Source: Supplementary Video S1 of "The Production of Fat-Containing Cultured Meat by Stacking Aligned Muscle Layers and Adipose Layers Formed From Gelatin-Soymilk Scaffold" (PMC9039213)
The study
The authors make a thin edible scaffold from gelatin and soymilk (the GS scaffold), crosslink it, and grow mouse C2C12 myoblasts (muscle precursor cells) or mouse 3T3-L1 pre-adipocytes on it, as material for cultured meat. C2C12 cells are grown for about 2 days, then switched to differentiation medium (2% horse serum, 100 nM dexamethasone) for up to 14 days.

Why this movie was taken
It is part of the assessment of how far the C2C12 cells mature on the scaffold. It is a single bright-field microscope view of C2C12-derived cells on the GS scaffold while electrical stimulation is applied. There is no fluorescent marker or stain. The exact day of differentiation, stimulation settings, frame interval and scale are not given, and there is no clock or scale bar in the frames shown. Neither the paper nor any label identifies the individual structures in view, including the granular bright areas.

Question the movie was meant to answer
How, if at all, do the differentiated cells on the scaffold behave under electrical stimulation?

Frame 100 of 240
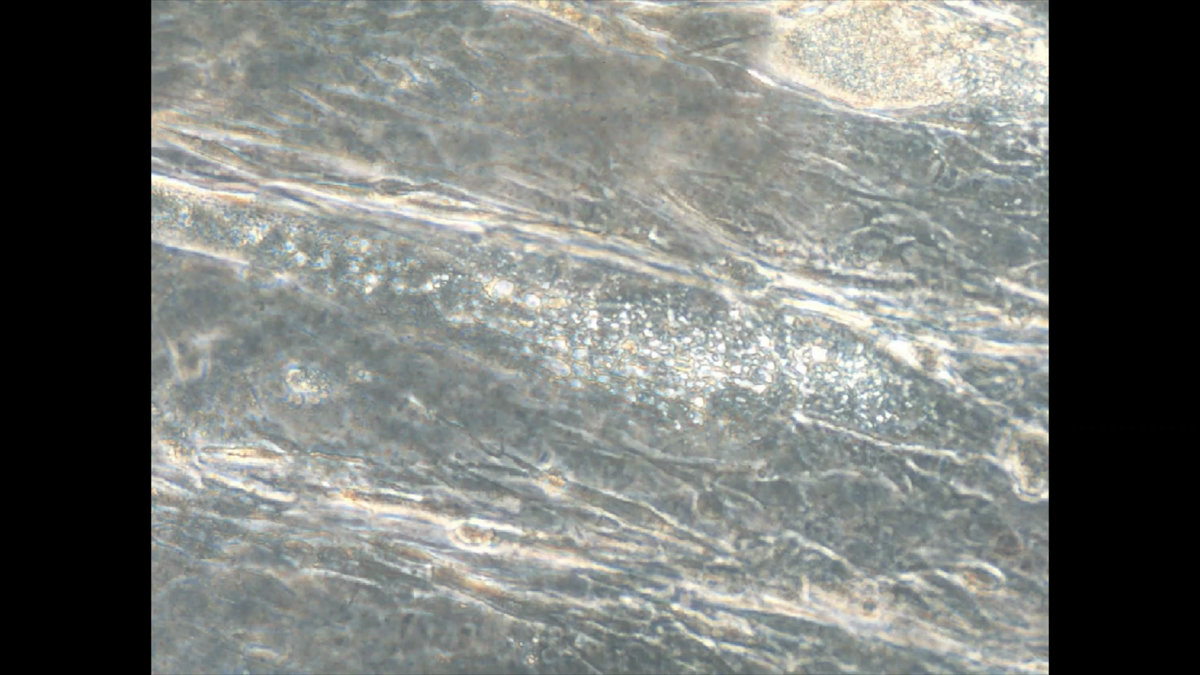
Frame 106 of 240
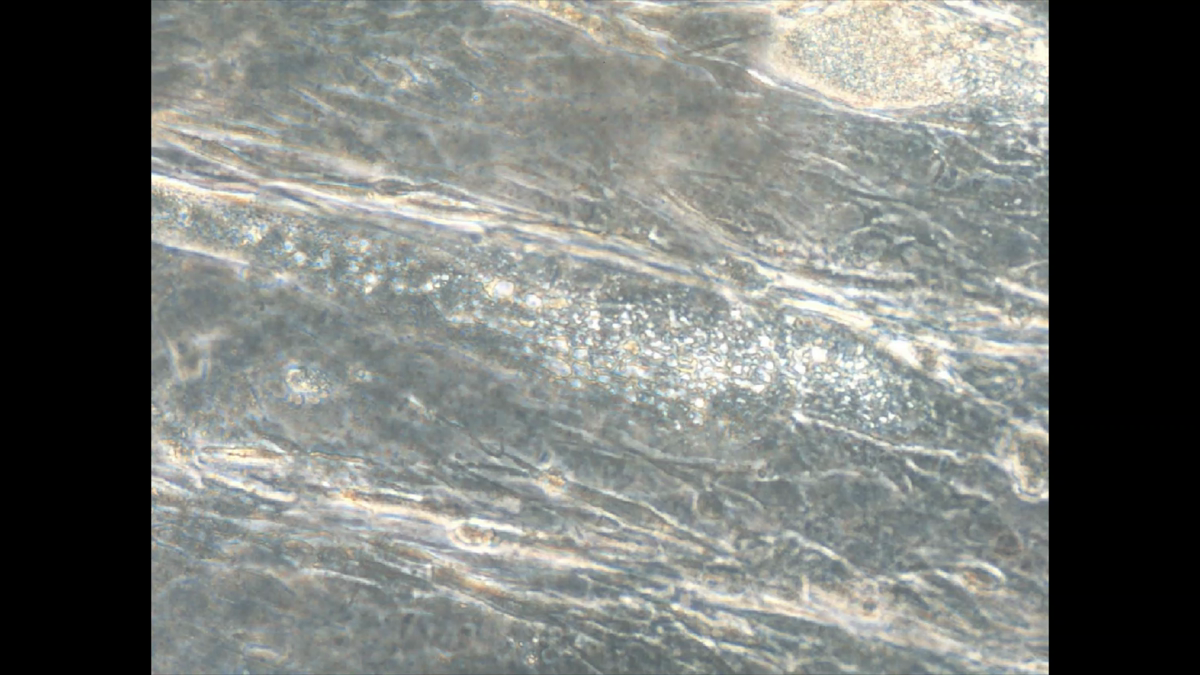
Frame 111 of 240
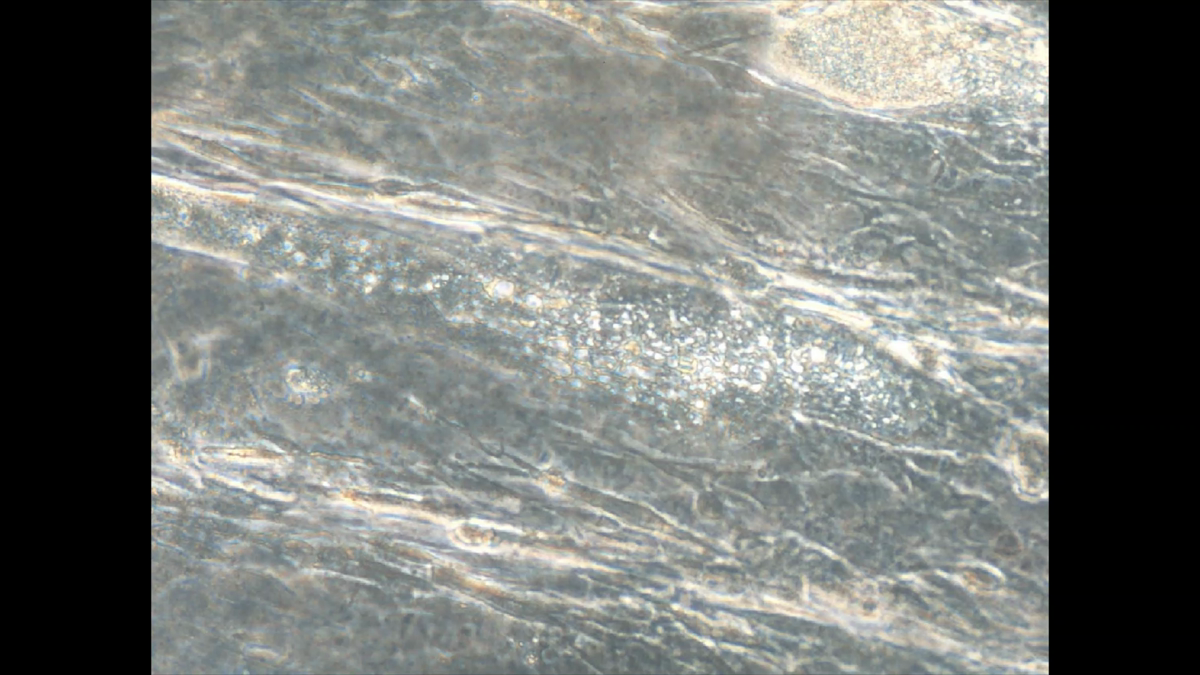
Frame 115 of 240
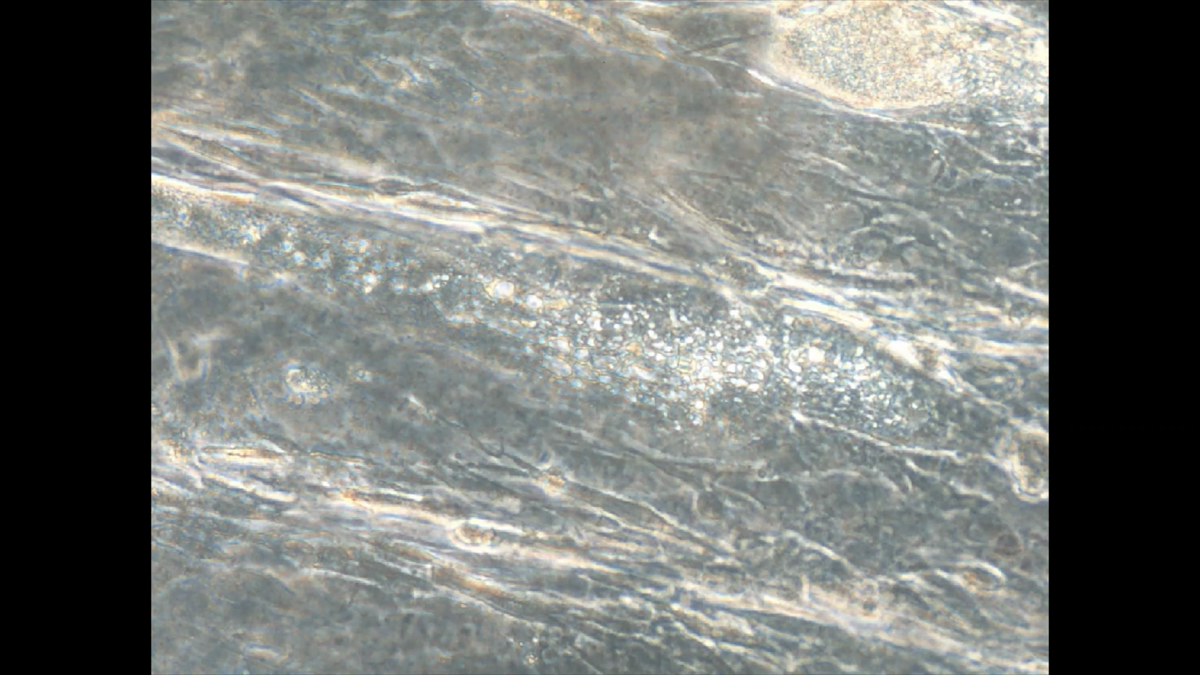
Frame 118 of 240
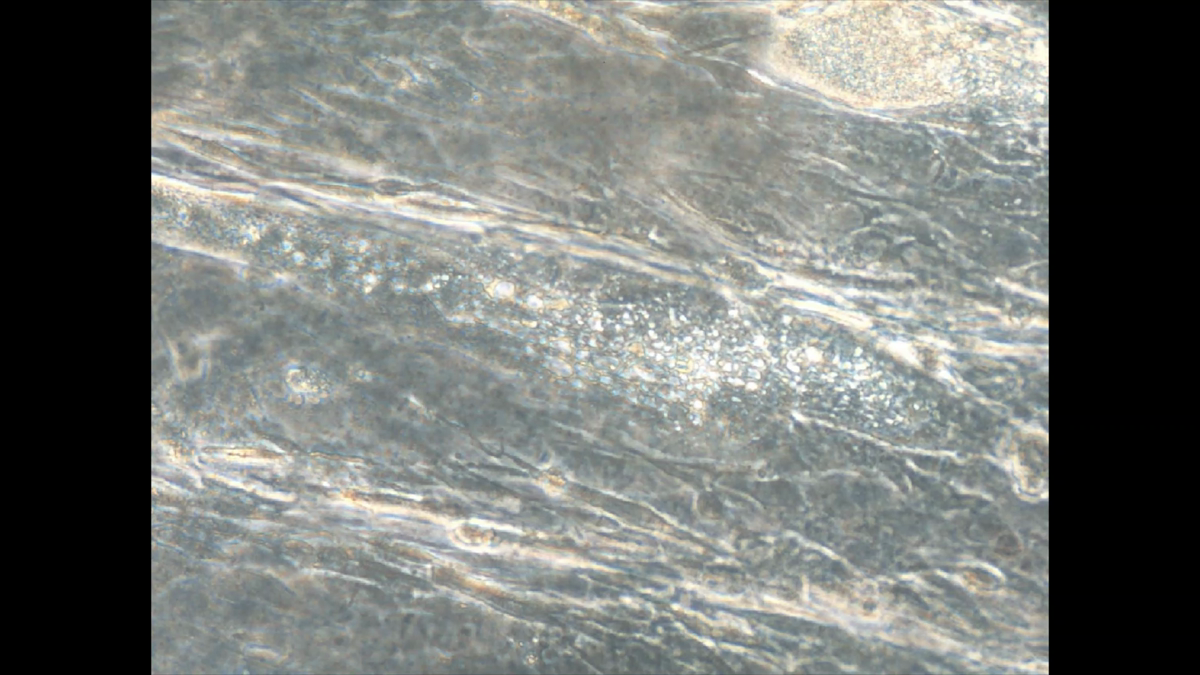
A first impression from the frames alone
One initiation zone splits into two fronts that move apart, leaving a stretched, inactive segment between them. Seen: after its peak the first zone lengthens again while shortening moves both toward the tip and into the crowded middle. The segment between goes a few percent past its resting length and does not contract again. Inference: this is how a focal source in an excitable medium behaves, with refractory cytoplasm behind each front. The source is off-centre in the cell, so an anatomical trigger site is possible, such as a cluster of release channels, the attachment of the thin process, or local membrane damage.

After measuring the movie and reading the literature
Muscle cell contraction splits into two travelling waves
In the one contraction filmed, in one cultured mouse muscle cell, a local squeeze split into two squeezes that travelled slowly in opposite directions and left a relaxed, slightly stretched piece between them.

In the one event filmed, in one fibre, the first reader's description holds. A zone near the tapered right end creeps shorter over frames 61-85, reaches about 10% shortening by frame 97, then relaxes while shortening moves out on both sides. By frame 112 there are two troughs, near 608 and 773 px along the fibre; by 121 they are near 553 and 796. The former source then sits 3.3-4.5% beyond rest, depending on which quiet frames define rest, and does not contract again in the clip. Three references and three window sizes give the same split, a second tracker agrees (r=0.995), and a simulated stationary contraction does not split.

Several measurements limit the reading. The fronts are unequal: 6.8 px per frame toward the middle, slowing to 4.4, and 2.5 toward the tip. The place of greatest shortening stalls at two sites although the onset keeps advancing. The far-left end, partly on the frame edge, also shortens from about frame 61, so the marked zone is not clearly the only source. Across the width the split is uneven: the upper strip relaxes about ten frames after the centre and still joins the source to the tip-side front at frames 106-112. Tissue beside the body moves too.

The best explanation is travelling activation, probably a wave of calcium release from internal stores. The calcium part is inference: nothing in the movie reports calcium, and playback speed and scale are unknown. Work in C2C12 cells partly speaks against it, since locally uncaged calcium stayed within about 20 um. A relay by stretch, staggered sites, or an overlapping second cell at the tip remain possible. The stretched middle needs no special state: the visible ends move little compared with the interior, so shortening on both sides must pull it long. Refractoriness was never tested, because nothing challenges the segment again. A release-channel cluster, an attachment site and membrane damage are equally untested.

The nearest paper opened shows calcium waves with localised contraction, running one or both ways within single injured heart cells. What is left as new is a mechanical two-way wave in one cultured skeletal myotube.

The source paper states only 'real time contraction under electrical stimulation'. Figs 2, 4 and 5 and all four supplementary images show no motion. The other movie is a rotating render. For readers of this video the useful point is modest: the filmed contraction is a slow travelling wave, and the clip alone does not show that each contraction follows a pulse.

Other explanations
1. Stationary zone with passive recoil: rejected; troughs travel on after the source has relaxed, and the simulated case does not split. 0.02.
2. Drift, focus, reference choice or compression: rejected; still background, second tracker, three references, three radii. 0.01.
3. Stretch-activated relay, where tissue ahead is pulled and then fires: not excluded; stretch of +2.6 to +8% precedes the middle-bound front at s 360-620. 0.12 as main carrier.
4. Two overlapping or adjacent myotubes, one making the tip-side front: not excluded without a membrane stain; onset is continuous over s 740-820. 0.1.
5. Several sites firing at staggered times rather than one wave: the stalls and the far-left zone favour it in part; the steady onset over s 440-640 speaks against it there. 0.1.
6. Pure elastic wave: unlikely; metres per second in frog muscle (abstract). 0.02.
7. Started by an electrical pulse: cannot tell. No pulse-locked strain is visible in quiet periods (residual sd 0.07% and 0.04%), but pulse times are unknown.
Rivals 3 and 5 overlap with travelling activation, and 4 concerns only one front, so the figures do not sum to 1.

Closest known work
Nearest opened: PMC9842683 (passages). Saponin-treated rat heart muscle cells show Ca2+ waves with localised contractions, travelling one or both ways at 117.8 um/s in fixed patterns, within single cells and unaffected by pacing. Left as new: the mechanical form of a two-way wave in a C2C12 myotube on an edible scaffold, with unequal fronts; n=1 and no calcium measured.
PMC5593883 (passages): C2C12; local depolarisation gives cell-wide Ca2+ in under 25 ms, uncaged Ca2+ stays within about 20 um. Same cell, no slow regenerative wave.
PMC5350183 (passages): Ca2+ injected into rat skeletal fibres triggers SR release and shortening; cites Cully 2014 on propagated release in skinned skeletal fibres (not opened).
PMC6190753 (passages): Ca2+-linked spontaneous contraction of myotubes is long known; electrical spikes travel 0.2-1.1 m/s.
PMC12143780 (abstract only): extending mechanical waves, 5.35 m/s, frog muscle.

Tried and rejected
Stationary zone with recoil; drift, reference and window-size artefacts; pulse-locked twitches in quiet periods, none seen; repeat in Video2, impossible. Thin bright process as trigger: its end lies near the source and is displaced 1-2 px with the contraction, which does not show cause. Motion is not strictly confined to the granular body: strips beside it move up to 4.3-4.9 px close to the edge (probably fibre margin or dragged tissue), and up to 1.4-1.5 px farther out on the upper side. My first report called neighbours almost still and front speed near-constant; both were too strong. Ten literature searches (checks except figure views, 24, 25) found no skeletal myotube report of a two-way contraction wave; the index is limited, so this is weak evidence.

